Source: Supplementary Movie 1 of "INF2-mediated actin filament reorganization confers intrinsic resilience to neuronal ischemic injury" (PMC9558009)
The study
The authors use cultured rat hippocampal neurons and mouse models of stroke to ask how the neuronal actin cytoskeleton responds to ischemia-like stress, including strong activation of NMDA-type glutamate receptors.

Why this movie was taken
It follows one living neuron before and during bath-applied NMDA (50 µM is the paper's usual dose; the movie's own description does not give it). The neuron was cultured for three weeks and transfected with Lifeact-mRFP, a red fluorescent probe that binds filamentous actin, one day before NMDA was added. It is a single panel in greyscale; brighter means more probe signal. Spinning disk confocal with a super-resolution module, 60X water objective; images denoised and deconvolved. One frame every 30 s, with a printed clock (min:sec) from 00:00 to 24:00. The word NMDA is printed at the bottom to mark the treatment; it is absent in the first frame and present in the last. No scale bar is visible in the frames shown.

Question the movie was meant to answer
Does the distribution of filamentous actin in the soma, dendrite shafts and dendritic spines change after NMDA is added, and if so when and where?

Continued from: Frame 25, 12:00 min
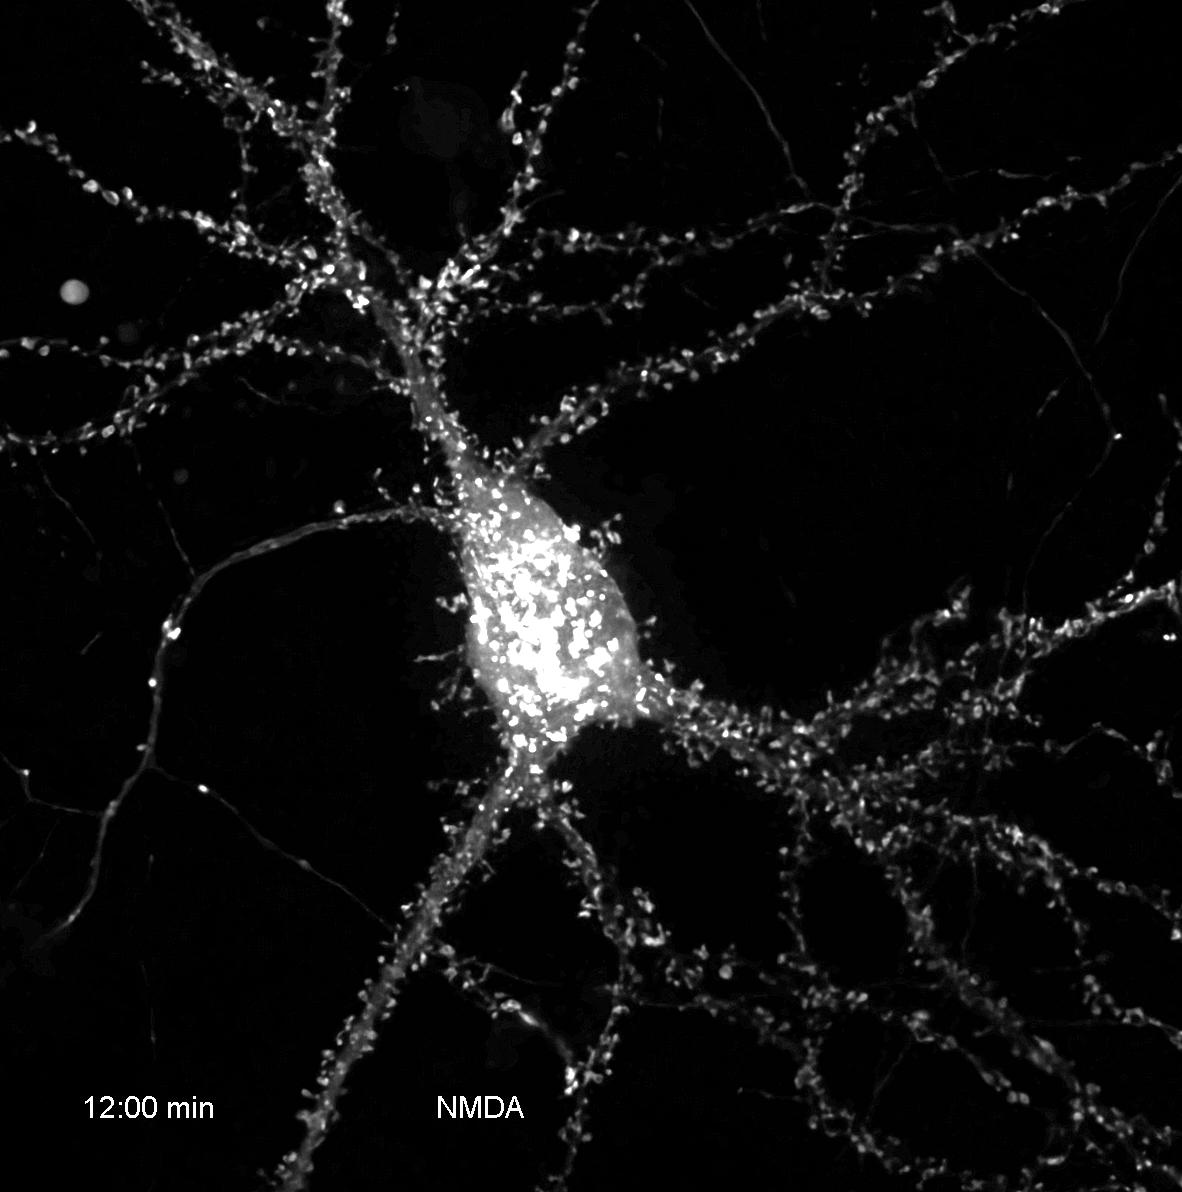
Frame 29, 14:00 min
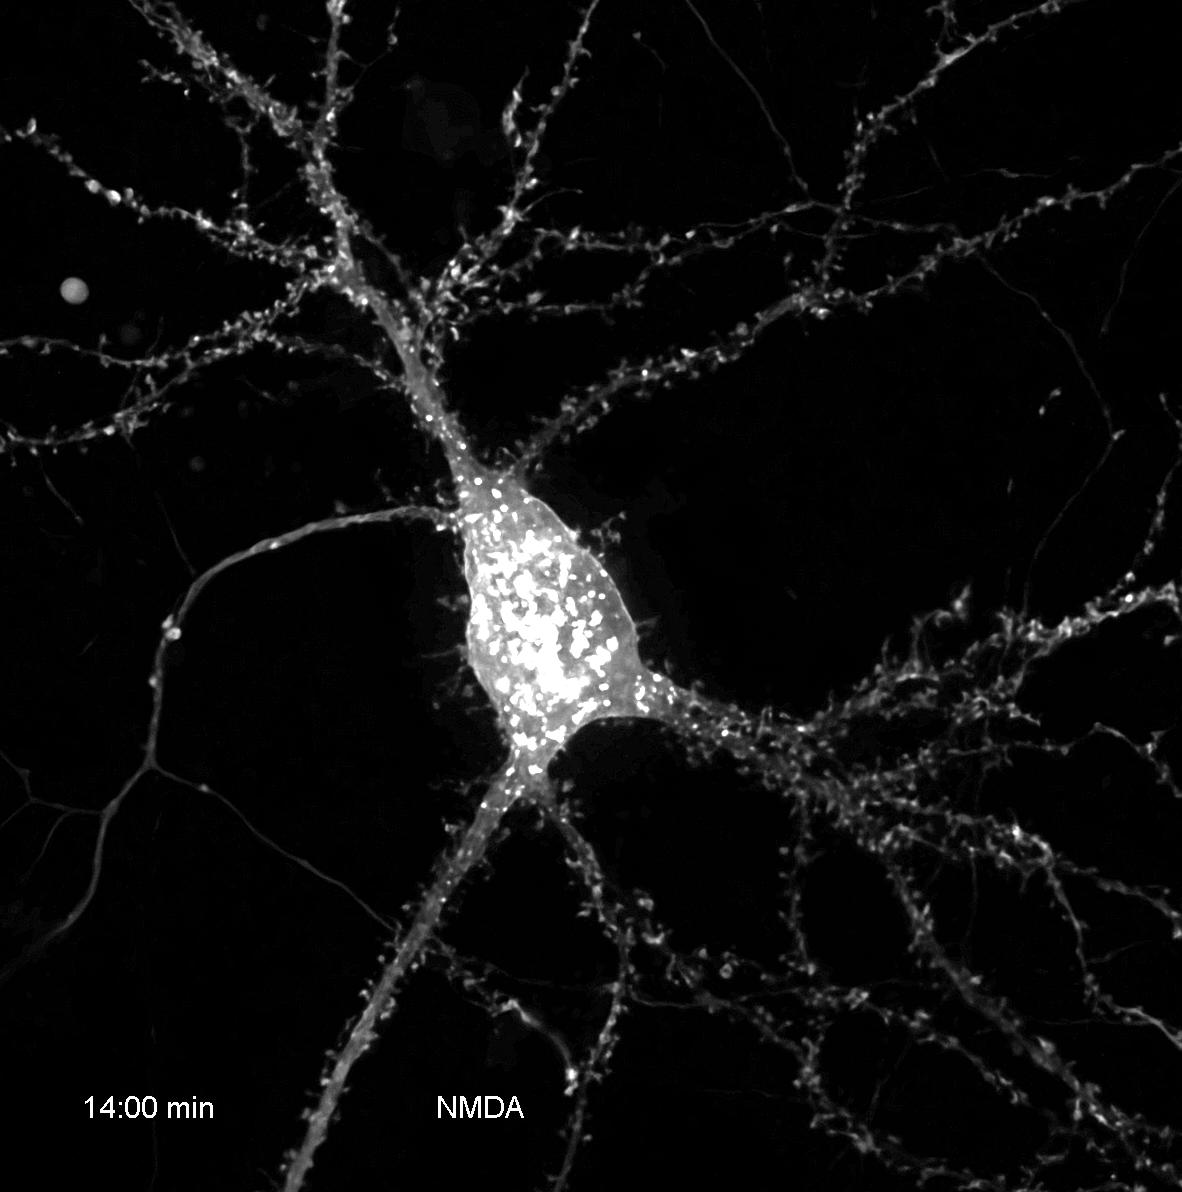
The neuron has begun redistributing its filamentous actin, eight to nine minutes after NMDA. Lifeact-mRFP fades from spine heads across most dendrites, leaving many small or wispy, while the main upper dendrite, the thick lower one and the presumed axon gain a more even shaft signal; the axon loses its resting speckle. A thin rim, still faint, appears at the soma edge, and the puncta look coarser. The shift starts around 13:00 to 13:30, and by 14:00 more than half of the spine signal that will leave has gone, much faster than the earlier drift. Because spines dim while shafts and cell edge brighten, bleaching or focus alone explains it poorly.

Calcium has probably tipped the balance. Cofilin-type severing could empty spines, as reported after NMDA in one study (PMC3825632), although another found less cofilin activity early in NMDA-induced spine shrinkage (PMC3989342). Formins could build the shaft and edge filaments; in other cells, however, calcium-activated INF2 assembles actin on the endoplasmic reticulum while the cortex loses it (PMC5140269), so INF2 alone would not predict a rim. Freed probe diffusing into shafts could contribute, but would not readily make a sharp rim. Faint heads show that not every spine has retracted, and the dendrites are not beaded.

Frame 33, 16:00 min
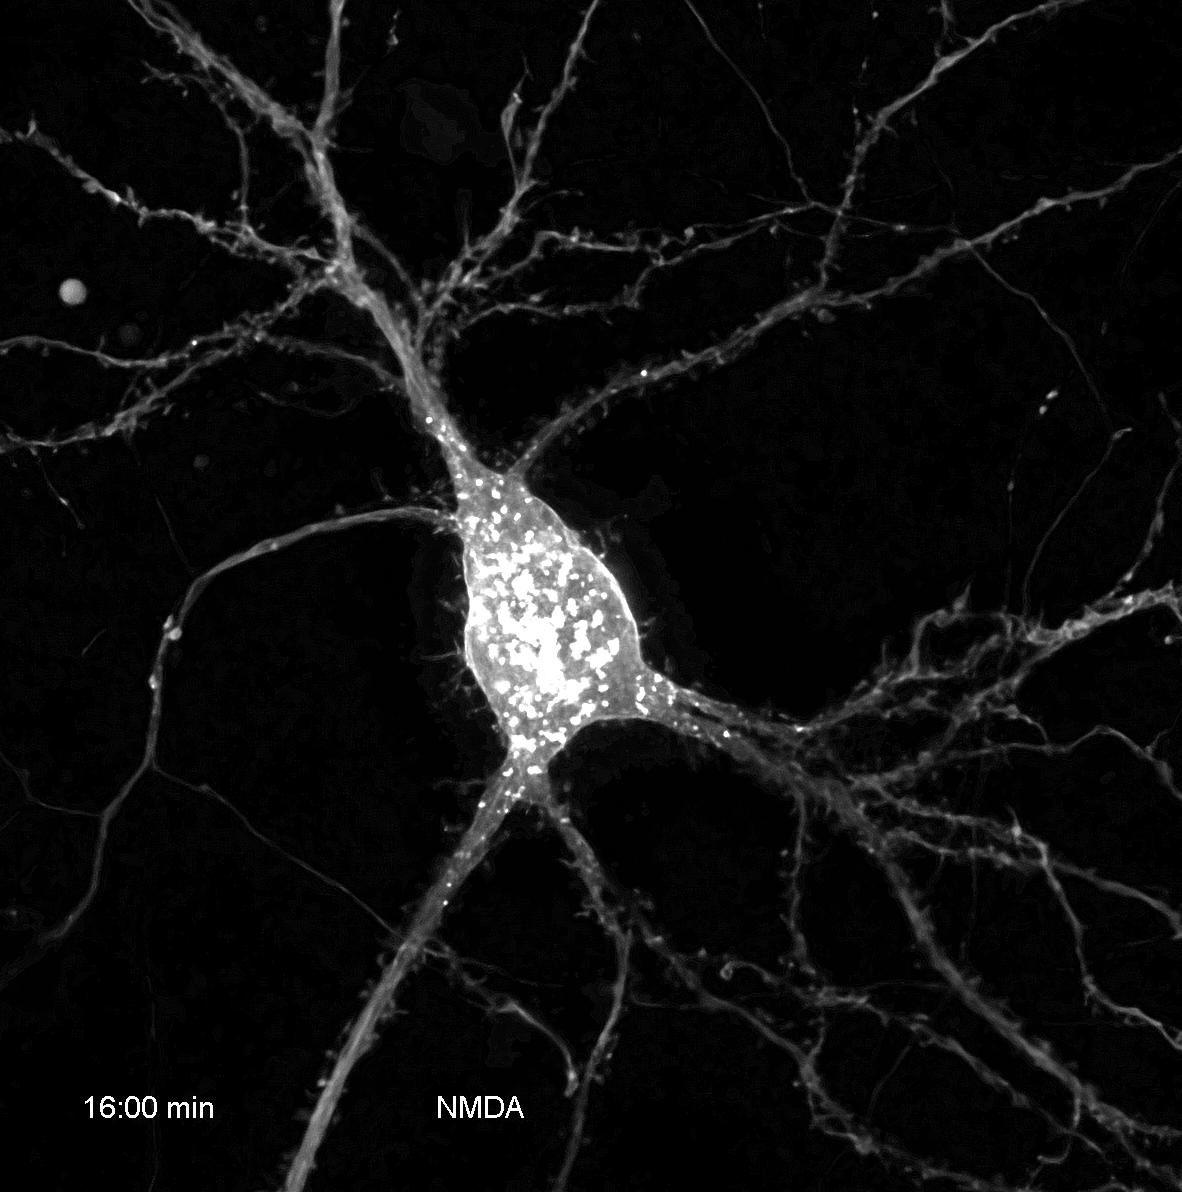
The neuron has now largely emptied its spines of filamentous actin and holds more of it in the dendrite shafts and under the soma membrane. Spines lose most of their signal between 13:30 and 15:00, on all branches almost together, and little more afterward. This is far faster than the roughly 17-minute turnover of stable spine filaments in other work (PMC4122166), so that pool was probably dismantled too, and the synchrony suggests a cell-wide calcium rise, though calcium is not measured.

The shafts become continuous, with lengthwise streaks in the thick dendrites and presumed axon. The soma rim sharpens by 15:00 and persists, while the haze between central puncta does not brighten, so the soma's gain is at its edge. Streaks and rim favour new or bundled filaments over freed probe alone, although deconvolution may sharpen them.

Many puncta in the soma and dendrite bases survive, so their actin is probably more stable or differently regulated. Faint stubs and dim rounded outlines still flank the shafts, so at least some spines have lost actin without fully retracting. The dendrites remain unbeaded, but after 15:00 the soma starts to widen, by about 2 to 3% at 16:00, which may be the first sign of swelling.

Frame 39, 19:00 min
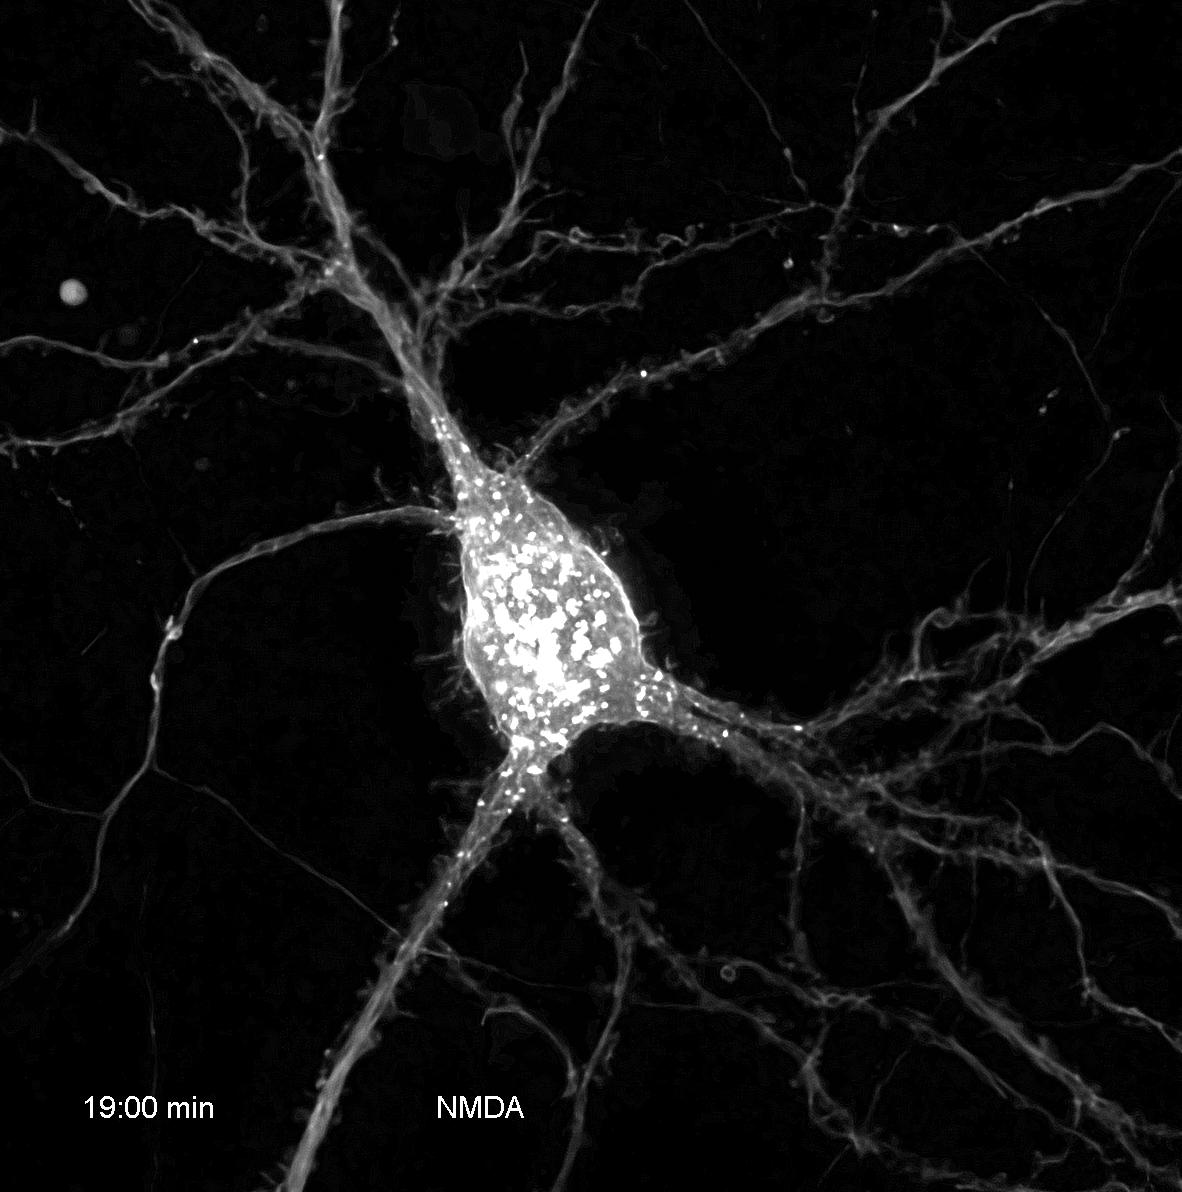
The neuron holds its rearranged actin, with spines still depleted and filaments retained in the shafts and soma cortex four minutes after the main switch, but the cell body is now enlarging. Between 15:00 and 17:30 both sides of the soma move outward and its puncta spread apart, and by 19:00 it is about 6% wider than before the switch. This fits mild swelling as ions and water follow NMDA receptor opening, though flattening could look similar because height is not seen.

No branch regains bright spine heads, so assembly there remains too weak to rebuild the lost pool. Lengthwise streaks persist in the thick dendrites and presumed axon. Freed probe should even out within seconds to minutes, so this favours stable or continually renewed filaments, without identifying their builders.

Dim rounded bulges along the shafts become clearer, perhaps emptied spines that have swollen. The soma rim is less even along the concave edge between the lower dendrites, and more puncta show at the dendrite bases. The thick dendrites stay unbeaded, but a thin fibre crossing the upper-right dendrite develops bright actin-rich swellings separated by dim stretches, so it may be starting to bead.

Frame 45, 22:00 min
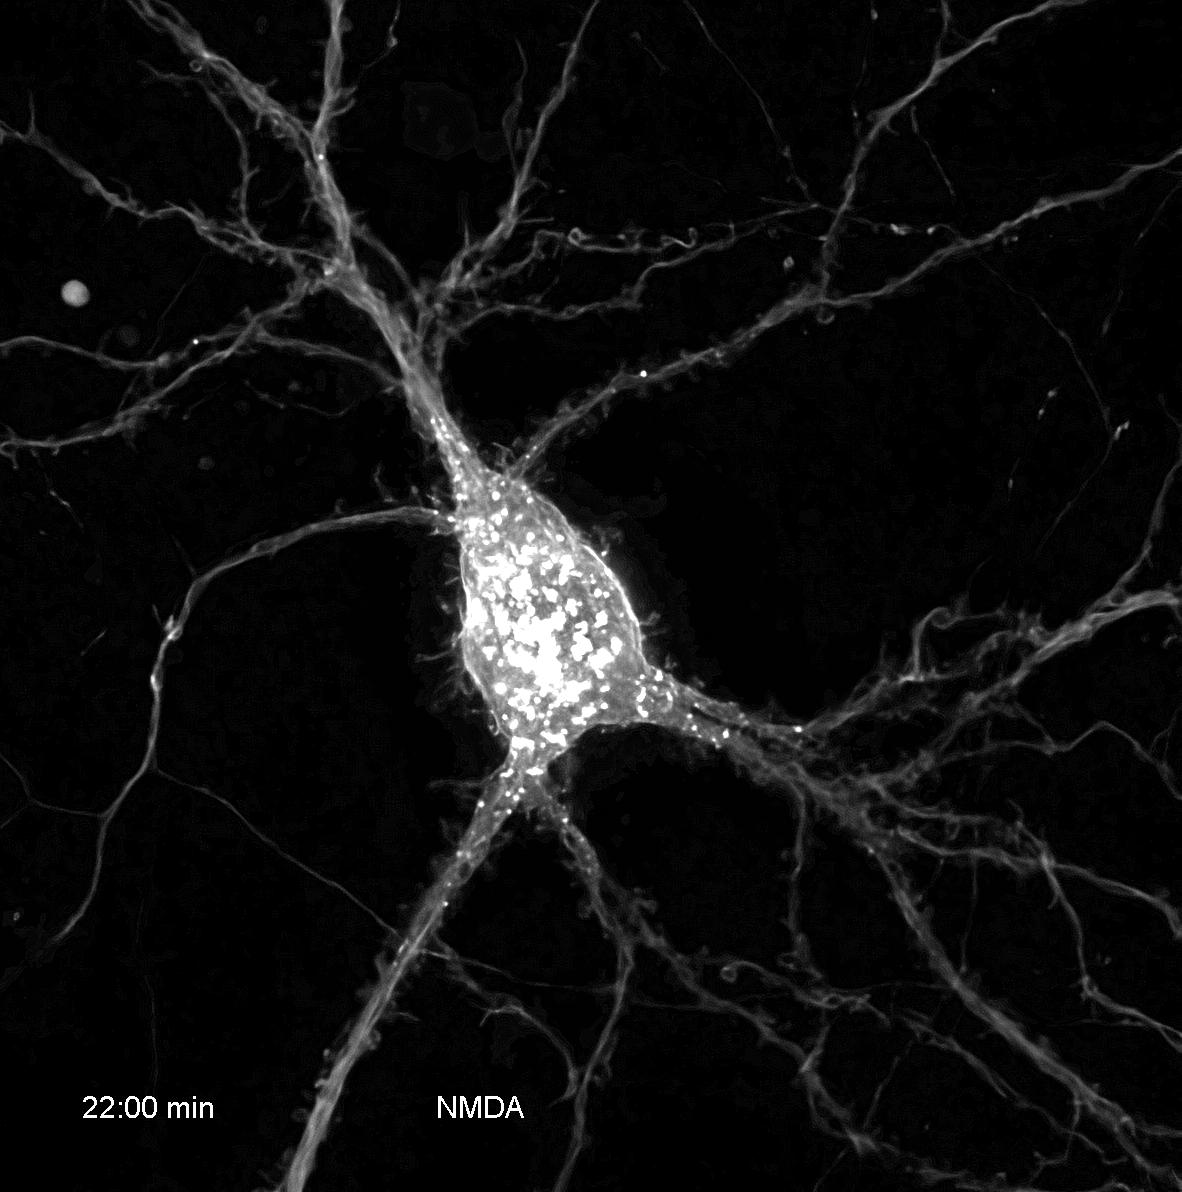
The neuron stays in its rearranged actin state, about 17 minutes after NMDA: spines remain depleted, the dendrite shafts and presumed axon keep their lengthwise streaks, and the rim under the soma membrane persists. No branch shows renewed bright heads or a sudden second loss, so the switch looks like a step to a new plateau rather than the start of a collapse.

The actin also seems less restless. Many soma puncta, dendrite-base spots and spine stubs keep nearly the same shapes and arrangement for three minutes, whereas soma puncta rearranged more over the same time before the switch. Filament turnover has probably slowed, perhaps because the remaining filaments are bundled or the cell is short of ATP, but a steady pattern could still hide exchange, which photobleaching recovery would test.

The soma's widening has slowed to a creep, at about 7% over its width before the switch, so any swelling is mild and nearly levelled off. Dim rounded bulges persist along the shafts, and the bright swellings on the thin fibre crossing the upper-right dendrite remain. The thick dendrites stay unbeaded, so the rearrangement lasts with limited structural change rather than breakdown.

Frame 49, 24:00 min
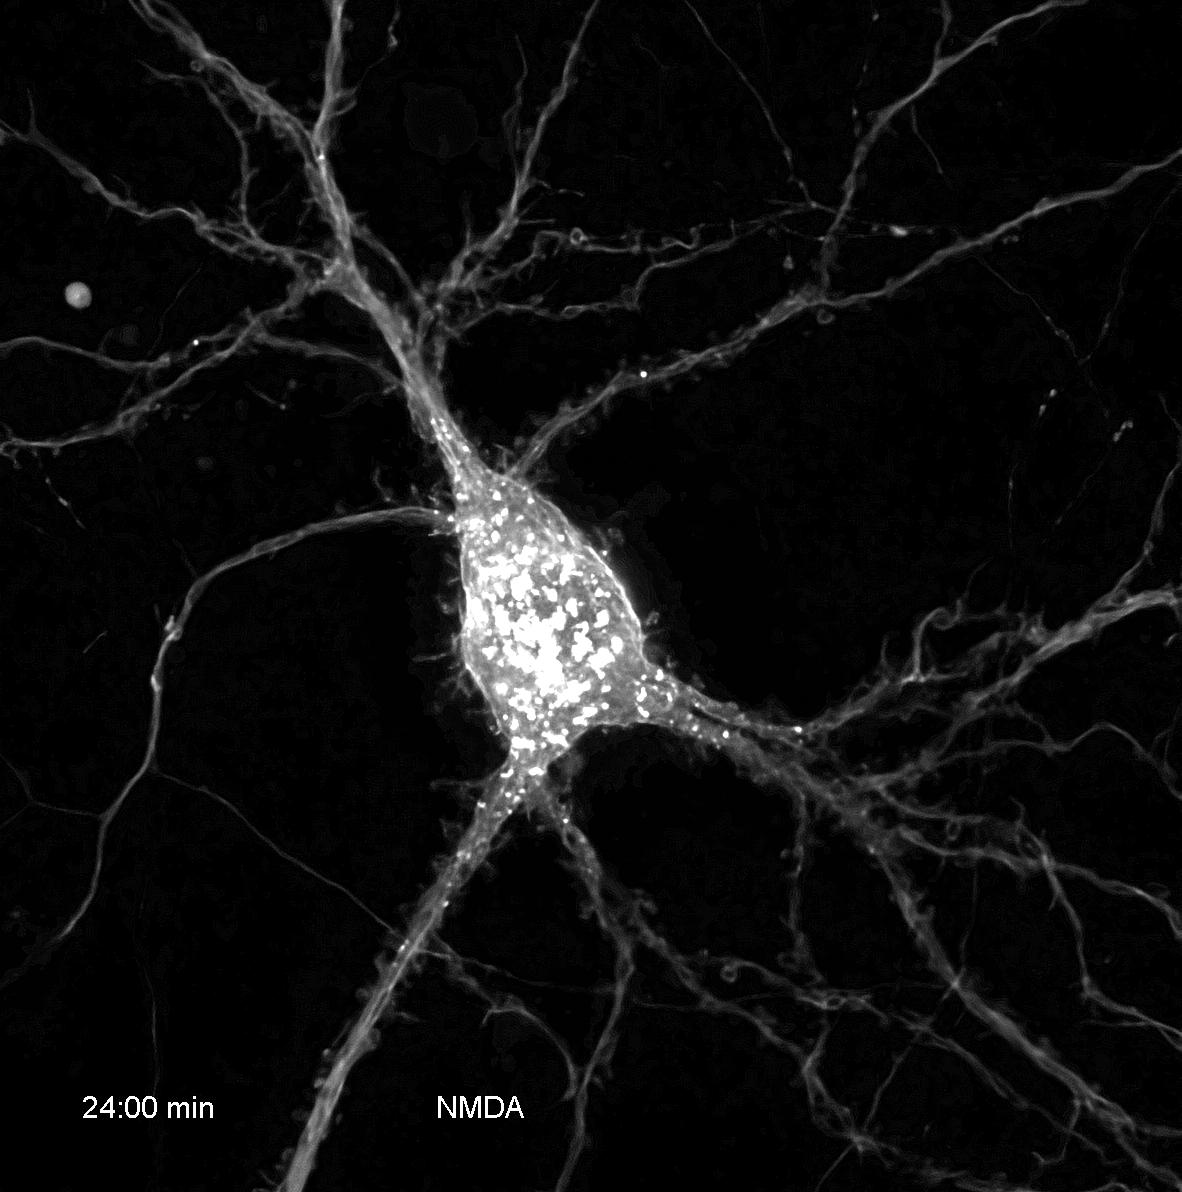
The neuron ends the movie still in its rearranged actin state, about 19 minutes after NMDA and nine after the main switch. Spines stay depleted, streaks remain in the thick dendrites and presumed axon, and the rim under the soma membrane persists with parallel streaks beside it. The soma puncta and dendrite-base spots again barely rearrange, which supports slowed remodelling, though exchange within them remains possible.

So filamentous actin did shift, but late: after eight minutes of near balance, spines on all branches emptied within about two minutes as shafts and soma cortex gained signal. That delay and synchrony suggest a cell-wide threshold, probably of calcium, rather than a direct effect of receptor opening. Loss of filaments in spines with new assembly elsewhere, perhaps by formins, remains the likeliest explanation.

The soma ends about 8% wider than before the switch, having begun to widen only after the actin moved, so swelling did not drive the rearrangement. That the widening soon slowed and the thick dendrites stayed unbeaded is compatible with actin reinforcing the stressed cell, but this single neuron tests neither protection nor, without washout, recovery.

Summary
This hippocampal neuron normally keeps its dendritic filamentous actin mainly in spines, where continual assembly and disassembly support excitatory synapses. Before NMDA, Lifeact-mRFP marks flickering spine heads between dim shafts, and dense puncta fill the soma. The NMDA label appears between 4:30 and 5:00, but the neuron keeps this arrangement through 12:00, with a drift of about a tenth that bleaching or focus can explain. Redistribution starts around 13:00–13:30, and spines on all visible branches lose most of their signal by 15:00, while shafts gain continuous lengthwise streaks and the soma forms a thin cortical rim. Many somatic puncta survive. From about 15:00 the soma also widens, mostly by 17:30, ending about 8% wider. The actin state persists to 24:00 without beading of the thick dendrites. NMDA receptors admit calcium, which in other work can activate cofilin-driven depolymerisation (PMC3825632) and formin-driven assembly (PMC5140269). Here, calcium probably crosses a cell-wide threshold that shifts filament assembly from spines to shafts and cortex, but neither calcium nor these regulators were measured.

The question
Yes: filamentous actin leaves spines and becomes more prominent in dendrite shafts and at the soma edge, about eight to ten minutes after NMDA. Frames at 00:00, 06:00 and 12:00 show spine-rich actin; 14:00 shows the transition; 16:00, 19:00 and 24:00 show the sustained new pattern. The soma's gain is at its margin: the haze between central puncta does not brighten, although saturation hides changes within the puncta. Opposite changes in spines and shafts argue against bleaching or focus alone. The paper's second movie, with SiR-actin, agrees on the delay and the soma: actin signal at the cell bodies starts to rise about four minutes after its NMDA label, climbs steeply from about seven to ten minutes and lasts to the end at 30:30. Neither movie has a vehicle control, so they cannot establish that NMDA caused the switch, and Lifeact cannot separate filament transfer from new assembly.

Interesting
First, the presumed axon changes too: its first stretch is speckled with actin until the switch and then turns into smooth streaks, while several bright spots along its thin branches fade by 15:00. Another thin fibre, of unknown identity, instead gains bright swellings. If the spots are boutons, presynaptic actin may share the response. Confidence is moderate for the change, low for the identity; an axon initial segment marker and synaptophysin would test it.

Second, the soma begins to widen only after the actin has moved, and dim rounded bulges remain where spines stood. The widening is clear, but whether it is swelling or flattening is not; a volume marker and a membrane marker would show whether emptied spines persist and swell.

Third, the delayed, nearly synchronous switch suggests a threshold, perhaps failing calcium clearance, since cultured neurons exposed to glutamate can lose calcium control after a delay (PMC9313431), though often later than here. Timing is clear, but slow drug delivery remains possible and the mechanism is a guess. Simultaneous calcium and ATP imaging, with a co-perfused dye to time drug arrival, would distinguish these; an NMDA receptor blocker would test receptor dependence.

